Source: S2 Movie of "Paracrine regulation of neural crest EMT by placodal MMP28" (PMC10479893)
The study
The authors lower MMP28 with Morpholinos or add MMP28 mRNA in Xenopus laevis embryos, and examine neural crest gene expression, epithelial-mesenchymal transition and migration.

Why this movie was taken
It is an ex vivo dispersion assay. Neural crest was dissected from stage 18 embryos, cut into pieces and plated on fibronectin-coated dishes. Greyscale images, 10x objective; no fluorescent marker is described. Four labelled columns, two example explants each (top and bottom), left to right: CMO (control Morpholino); MOatg (translation-blocking MMP28 Morpholino, 8 ng); MOatg+mRNA (the same Morpholino plus 1200 pg wild-type MMP28 mRNA lacking the Morpholino's binding site); mRNA (wild-type MMP28 mRNA alone, 1200 pg). Filming starts about 1 h after plating. The caption gives one image every 3 min and 7.5 h in total, but the file has 75 frames, so the interval between frames is uncertain (7.5 h would mean about 6 min). No clock or scale bar.

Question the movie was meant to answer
Does lowering MMP28, adding it, or doing both change how neural crest explants behave on fibronectin over several hours, compared with control?

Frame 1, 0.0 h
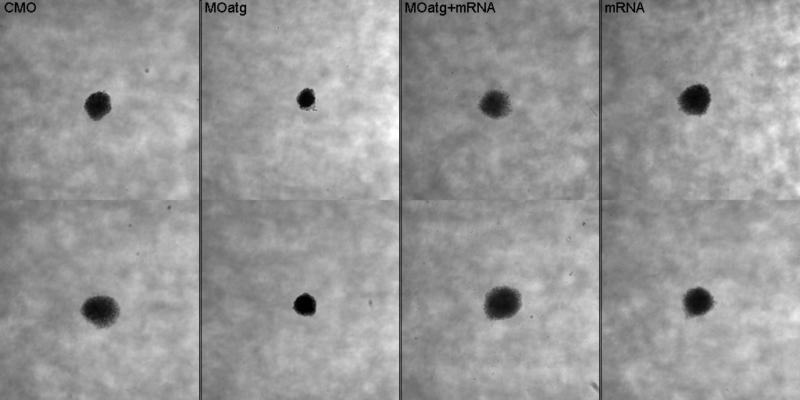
Each explant is a piece of cephalic neural crest, a cohesive cluster of yolk-laden cells taken at stage 18, shortly before the crest would leave the neural folds. On fibronectin, Xenopus crest normally attaches through integrins (mainly α5β1), and its edge cells flatten and extend protrusions outward. As epithelial-mesenchymal transition proceeds, cadherin adhesion is remodelled and contact inhibition of locomotion drives cells apart, so the cluster spreads as a sheet and then disperses. MMP28 is a secreted metalloproteinase, so it could act on matrix or surface proteins, or on the EMT programme itself. The assay asks whether crest with less MMP28 still spreads, whether resistant mRNA restores this, and what extra MMP28 does alone.

About 1 h after plating, all eight explants are still compact and multilayered, thick enough to block most transmitted light, and no cells have clearly left. Control, rescue and mRNA explants have finely ragged margins, probably edge cells rounding outward or beginning to attach. The two MOatg explants are the smallest and densest, with smoother outlines. That could mean weaker early spreading or tighter cohesion, but the pieces may simply have been cut smaller, so each explant's later expansion must be judged against its own starting size.

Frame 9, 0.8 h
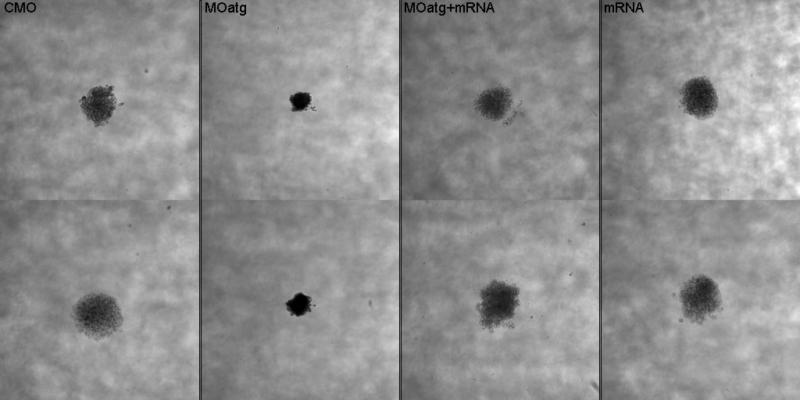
Control crest has begun to spread on fibronectin. Both explants widen and let more light through until individual cells show, so the pile is flattening as cells move outward and down onto the substrate, probably pulled by integrin-anchored edge cells. Cells bulge or separate at the margin of the upper one. The mRNA explants also spread, so extra MMP28 does not block this step; the upper one stays dense until about 0.5 h, then loosens quickly.

The MOatg explants change shape and shift slightly but stay compact and opaque, with little net gain in area. They are not inert, but they fail to turn thickness into spread area. That favours weak attachment or retained cohesion over small starting size alone, though simple delay remains possible.

Rescue crest behaves more like control: the lower explant loosens into ragged lobes, and the upper one sheds a few cells on one flank while its main body expands little. Restoring MMP28 therefore seems to recover early spreading, unevenly.

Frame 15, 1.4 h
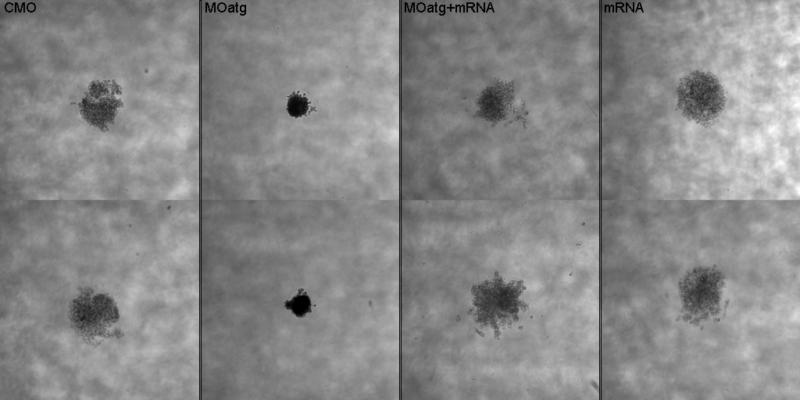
Control crest is moving from spreading to loosening: gaps open among the cells of the upper explant by 1.4 h, so cell-cell contacts are giving way inside the cluster as well as at its edge. Cadherin remodelling and contact inhibition of locomotion probably drive this, though traction could also tear a thinning sheet. The lower control stays continuous. A notch and shallow crease mark off a smooth, rounded lobe, which could be a fold or a local strain rather than broken contacts, while a few edge cells pull away on another side.

Rescue crest follows, with the lower explant breaking its margin into radial lobes and shedding cells, while the upper one loosens more modestly. The upper mRNA explant instead thins evenly into a round, still-coherent sheet, and the lower one frays at its edge.

MOatg crest remains opaque. The upper explant rounds up by about 1.1 h, as expected if cohesion outweighs pull from the substrate, then small rounded cells bead out along its margin from 1.2 h; it widens by roughly a quarter after 0.8 h without letting light through, perhaps as a thick pile settling onto fibronectin. The lower one pushes out a small lobe and a few cells but gains almost no area. Edge cells can therefore loosen with less MMP28, which keeps delay possible, but neither core thins. Both control explants now cover close to twice their starting area.

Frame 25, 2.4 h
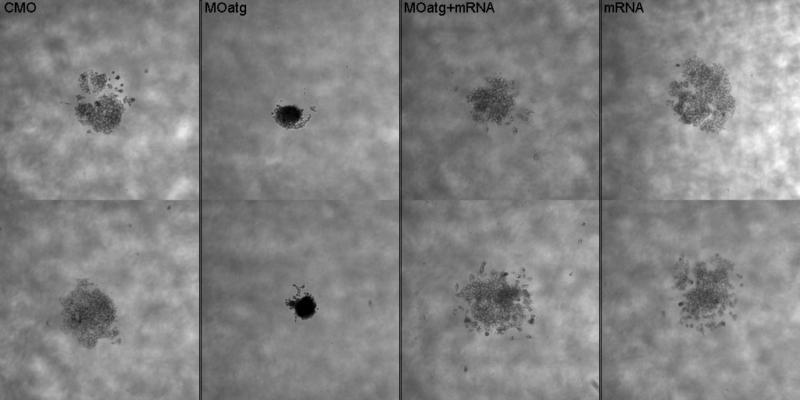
Crest in the three MMP28-competent conditions is now passing from spreading to true dispersion, though not uniformly. The lower rescue explant is furthest along, its lobes breaking into single cells around most of the margin by about 2.1 h, and the lower mRNA explant follows. The upper mRNA sheet keeps widening, then opens gaps within itself by 2.4 h. The upper control separates into a main sheet and a smaller group, with individual cells between them; some look dark and compact, so they may be rounded or loosely attached.

The lower control spreads as one sheet: the crease in it smooths out by about 1.7 h, so its contacts hold while its edge sheds a few cells. Control crest can therefore flatten well before it disperses.

MOatg cores stay opaque, but the upper one gains a thin fringe at its base from about 2.1 h, probably edge cells flattening on fibronectin. Attachment is therefore not abolished. The lower core rounds into a ball while a few cells string out from one flank, suggesting persistent cohesion or slow spreading.

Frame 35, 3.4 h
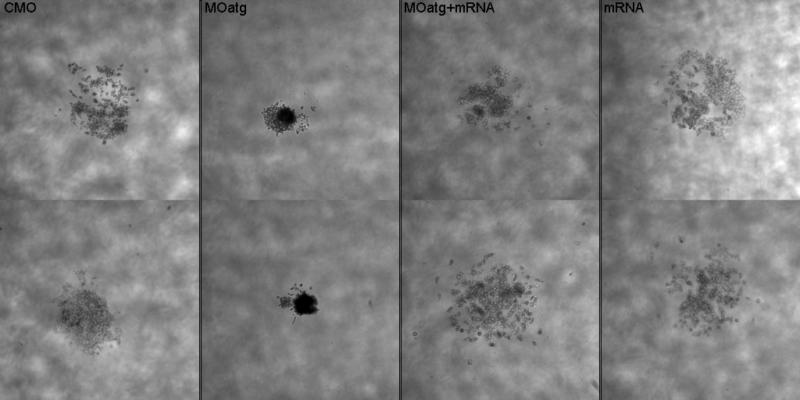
MMP28-depleted crest can still spread: cells of the upper MOatg explant now leave the opaque core and form a broad, thin collar on the substrate. The collar grows steadily from about 2.6 h, mostly on one flank, while the core shrinks, so thickness is being turned into area. On the opposite flank the thin fringe of 2.4 h breaks up by about 3.1 h into separate cells and small groups, so depleted cells can also part from one another. For this explant, my 0.8 h reading of failed spreading should become delayed spreading. The lower core stays opaque, although its outline roughens by 3.4 h and a small cell group works away from one flank, so the delay varies, perhaps with knockdown level or initial packing.

The upper control sheet, coherent at 2.4 h, breaks into clumps and single cells by 3.4 h, whereas the lower control remains a sheet shedding only a few edge cells. Both rescue explants loosen further, the lower one through its former core; in the upper one a small, dark, rounded clump condenses by 3.3 h. The upper mRNA explant opens into a broken ring as its central gap widens, probably because cells pull outward while contacts weaken. Relative to their own starts, the MOatg explants now cover about 1.5 and 2 times the area, and the others about 2.5 to 4.5 times; extra MMP28 does not clearly outpace control.

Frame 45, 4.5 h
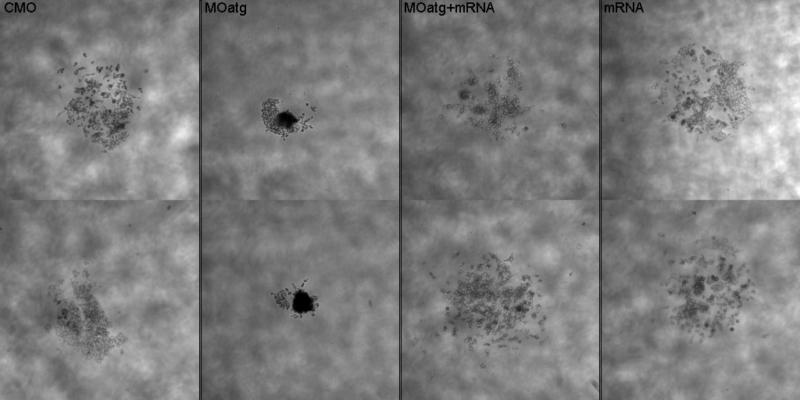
The lower control sheet now loses cohesion from within. From about 3.8 h a cleft opens along its length, and by about 4.1 h two bands lie side by side with small groups leaving their ends. Cells on either side probably pull in opposite directions while cadherin contacts weaken. By 4.5 h the cleft is widest toward one end but cells already bridge its other end, so separation is incomplete.

The other control, rescue and mRNA explants still expand, but more slowly, by roughly 10 to 25% over this hour, and mostly redistribute cells inside. The upper rescue core breaks into clumps, and cells scatter into the open centres of the upper control and upper mRNA explants. In the lower mRNA explant, cells condense into dark clumps from about 4.2 h. Known co-attraction through C3a, which counterbalances dispersal in this tissue (PMC3272547), could gather or hold such groups, but incomplete separation or piling would look similar.

In the upper MOatg explant, part of the collar pulls off the core as a coherent arc, leaving a gap from about 4.2 h while its other end still borders the core. Scattered cells remain separate on the opposite flank, so some depleted cells move singly while many more stay together. The lower core remains opaque, with only a small group beside it, so delay alone explains it less well.

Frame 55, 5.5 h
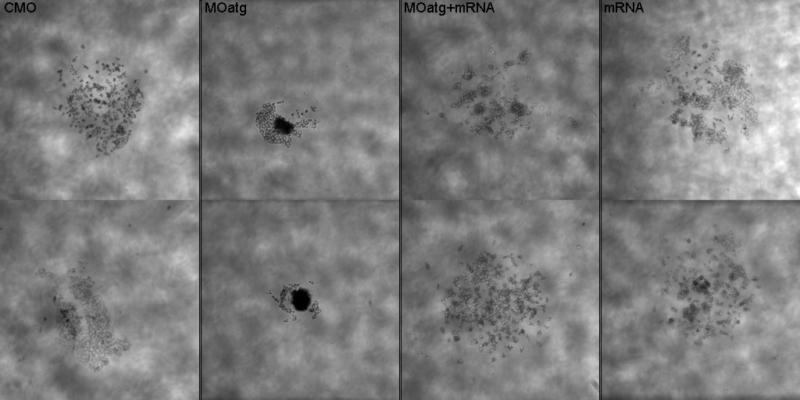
Crest with MMP28 is now mostly sorting into single cells or small clusters while its outward advance slows to roughly 5 to 20% in area over this hour. In the upper control, most of the dense patch loosens by about 5.0 h and its cells become more evenly spaced, as contact inhibition of locomotion would produce, although a small dark clump stays near one flank, which keeps a smooth, continuous edge. The lower rescue explant also spaces out evenly. The upper rescue and upper mRNA explants instead resolve into separate clumps, the rescue explant also sending a short strand of cells outward and the mRNA ring breaking into strands, and dark clumps persist in the lower mRNA explant. Residual cadherin adhesion or C3a co-attraction could hold these groups together. The lower control is still expanding faster than most; cells bridge much of its cleft by about 4.8 to 5.0 h, then the gap reopens along its middle by 5.5 h, so contacts there break and re-form rather than failing once.

The upper MOatg collar broadens into a crescent of closely packed cells while its core shrinks slightly; it still touches the core on one side. Separate cells lie beyond the opposite flank. Around the lower core, a sparse, incomplete fringe of cells appears by 5.5 h, but the core stays round and opaque. Depleted cells can therefore leave, while cohesion or poor recruitment onto fibronectin probably retains the rest.

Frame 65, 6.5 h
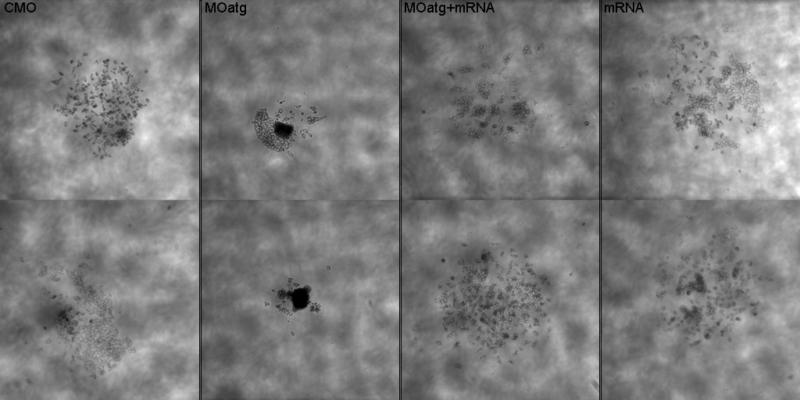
Crest with MMP28 now keeps rearranging while most footprints advance little, so dispersal and clumping appear to coexist. In the upper control, cells fill the formerly open centre and the smooth flank breaks up by about 6.0 h, yet the small clump left beside that flank since before dispersal condenses and darkens from about 5.8 h instead of dissolving. A new clump appears at the margin of the lower rescue explant by about 5.9 h, and those in the lower mRNA explant change shape without dissolving. Residual cadherin contacts or C3a co-attraction could gather or hold these cells, although local detachment and piling would look similar. The lower control is the exception: its thinner band broadens, edge cells move out and its area grows by about a fifth, while the cleft becomes indistinct and the dark group beside it thickens and blurs, probably rising out of focus.

In the upper MOatg explant, the packed crescent widens and its free end stands off from a nearly unchanged core, while its other end still borders it. On the opposite side, separate cells, some elongated, spread farther round the core. This explant is now expanding faster than any MMP28-competent one. The lower core turns from round to angular by about 6.2 h, perhaps pulled by attached cells, but its fringe gathers into small clusters instead of widening. Depleted cells therefore remain motile, while most of this core still fails to spread.

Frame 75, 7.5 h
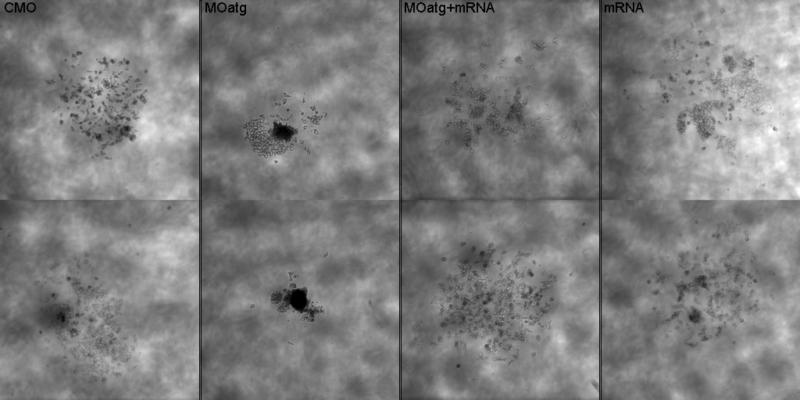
MMP28-depleted crest is still moving out onto fibronectin at the end, mostly as one cohesive group. The upper MOatg crescent broadens from about 6.8 h into a fan of packed cells as its free end draws back toward the core and the gap there closes. Separate cells, some elongated, also lie scattered beyond the core's other flank, so a minority disperse singly. This explant's area grows by about a fifth in the last hour, more than any other, so it had not finished spreading. The core's edge roughens, perhaps as cells loosen from it, but its size hardly changes. The lower core rounds up again by 7.0 h while clusters on two flanks enlarge modestly; it stays opaque, so its angular shape was transient.

Most MMP28-competent explants keep rearranging within nearly fixed footprints, though the lower control still widens. The lower mRNA clumps partly loosen, whereas strands in the upper mRNA explant draw together into a smooth-edged patch by 7.5 h, probably through residual adhesion or co-attraction; these cells had stayed in contact rather than returning from full dispersal.

Across these examples, MMP28 loss delays spreading and leaves an undispersed core, resistant mRNA largely restores dispersion, and extra MMP28 gives no clear gain. Whether MMP28 acts through adhesion, matrix or the EMT programme cannot be read from this movie.

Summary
Neural crest explants attach to fibronectin, flatten as edge cells pull outward, then disperse as epithelial-mesenchymal transition weakens contacts and colliding cells move apart. The movie shows this spreading and dispersal; the integrin, cadherin and contact-inhibition steps are known from other work (PMC4920151, PMC4552721). All eight explants start compact. By 1.4 h, control, rescue and mRNA crest has thinned or loosened to about twice its starting area, while both MOatg explants remain opaque. Between 2.4 and 3.4 h, the upper control, both rescue and both mRNA explants break into clumps and single cells; the lower control stays a sheet and begins to split from about 3.8 h. After about 4.5 h most of these footprints grow slowly while cells rearrange and some clumps condense, but the lower control keeps widening. The upper MOatg explant forms a thin collar from about 2.6 h, which becomes a packed fan by 7.5 h, and loses separate cells from its opposite flank; it is still expanding at the end. The lower one releases only small groups and a few cells. Both keep opaque cores. All times assume a 7.5 h recording.

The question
Partly. Lowering MMP28 delays spreading and leaves an undispersed core: at 1.4 h the MOatg explants are compact while the others have thinned or loosened, and at 7.5 h both retain cores. Depletion does not abolish attachment, movement or separation, as the upper collar and the cells opposite it show from 3.4 h. Resistant mRNA largely restores dispersion, most clearly in the lower rescue explant at 3.4 h, which argues against an off-target Morpholino effect. Extra MMP28 disperses crest without clearly exceeding control. By the end the upper MOatg explant has expanded about fivefold from its own start, like the controls (about five- and sixfold), whereas the lower has only doubled, so timing and the retained core separate the conditions better than final area. With two examples per condition, smaller starting MOatg pieces and uneven controls, effect size is uncertain. In the study's S1 movie, MOatg explants about as large as a control at the start also stay dense, so small size alone is an unlikely cause.

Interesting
1. Depleted crest divides into an opaque core, a packed moving fan and a minority of separate cells (3.4 to 7.5 h). Cells might differ in knockdown level, or need substrate contact to leave. The pattern is clear in one explant; its cause is unknown. Tracer co-injection and cadherin and integrin imaging could separate these; mixing with wild-type crest would test whether secreted MMP28 rescues neighbours.

2. Clumps persist or condense inside dispersing crest with MMP28. New ones form in the lower mRNA explant from about 4.2 h and the lower rescue explant from about 5.9 h; those in the upper control and upper mRNA explants are remnants that tighten late. Residual adhesion or C3a co-attraction (PMC3272547) could balance dispersal, but local detachment or poor health could look similar. I am moderately sure of the condensation. Nuclear tracking, C3aR inhibition and a viability dye would test this.

3. Explants open from within: a central gap in the upper mRNA sheet (3.4 h), and a cleft in the lower control that opens by about 4.1 h, is partly bridged by 5.0 h and reopens by 5.5 h. Contacts in a thinning sheet may break and repair repeatedly before they fail. This is tentative; traction-force and cadherin imaging, with laser cuts at early and late stages, would test it.

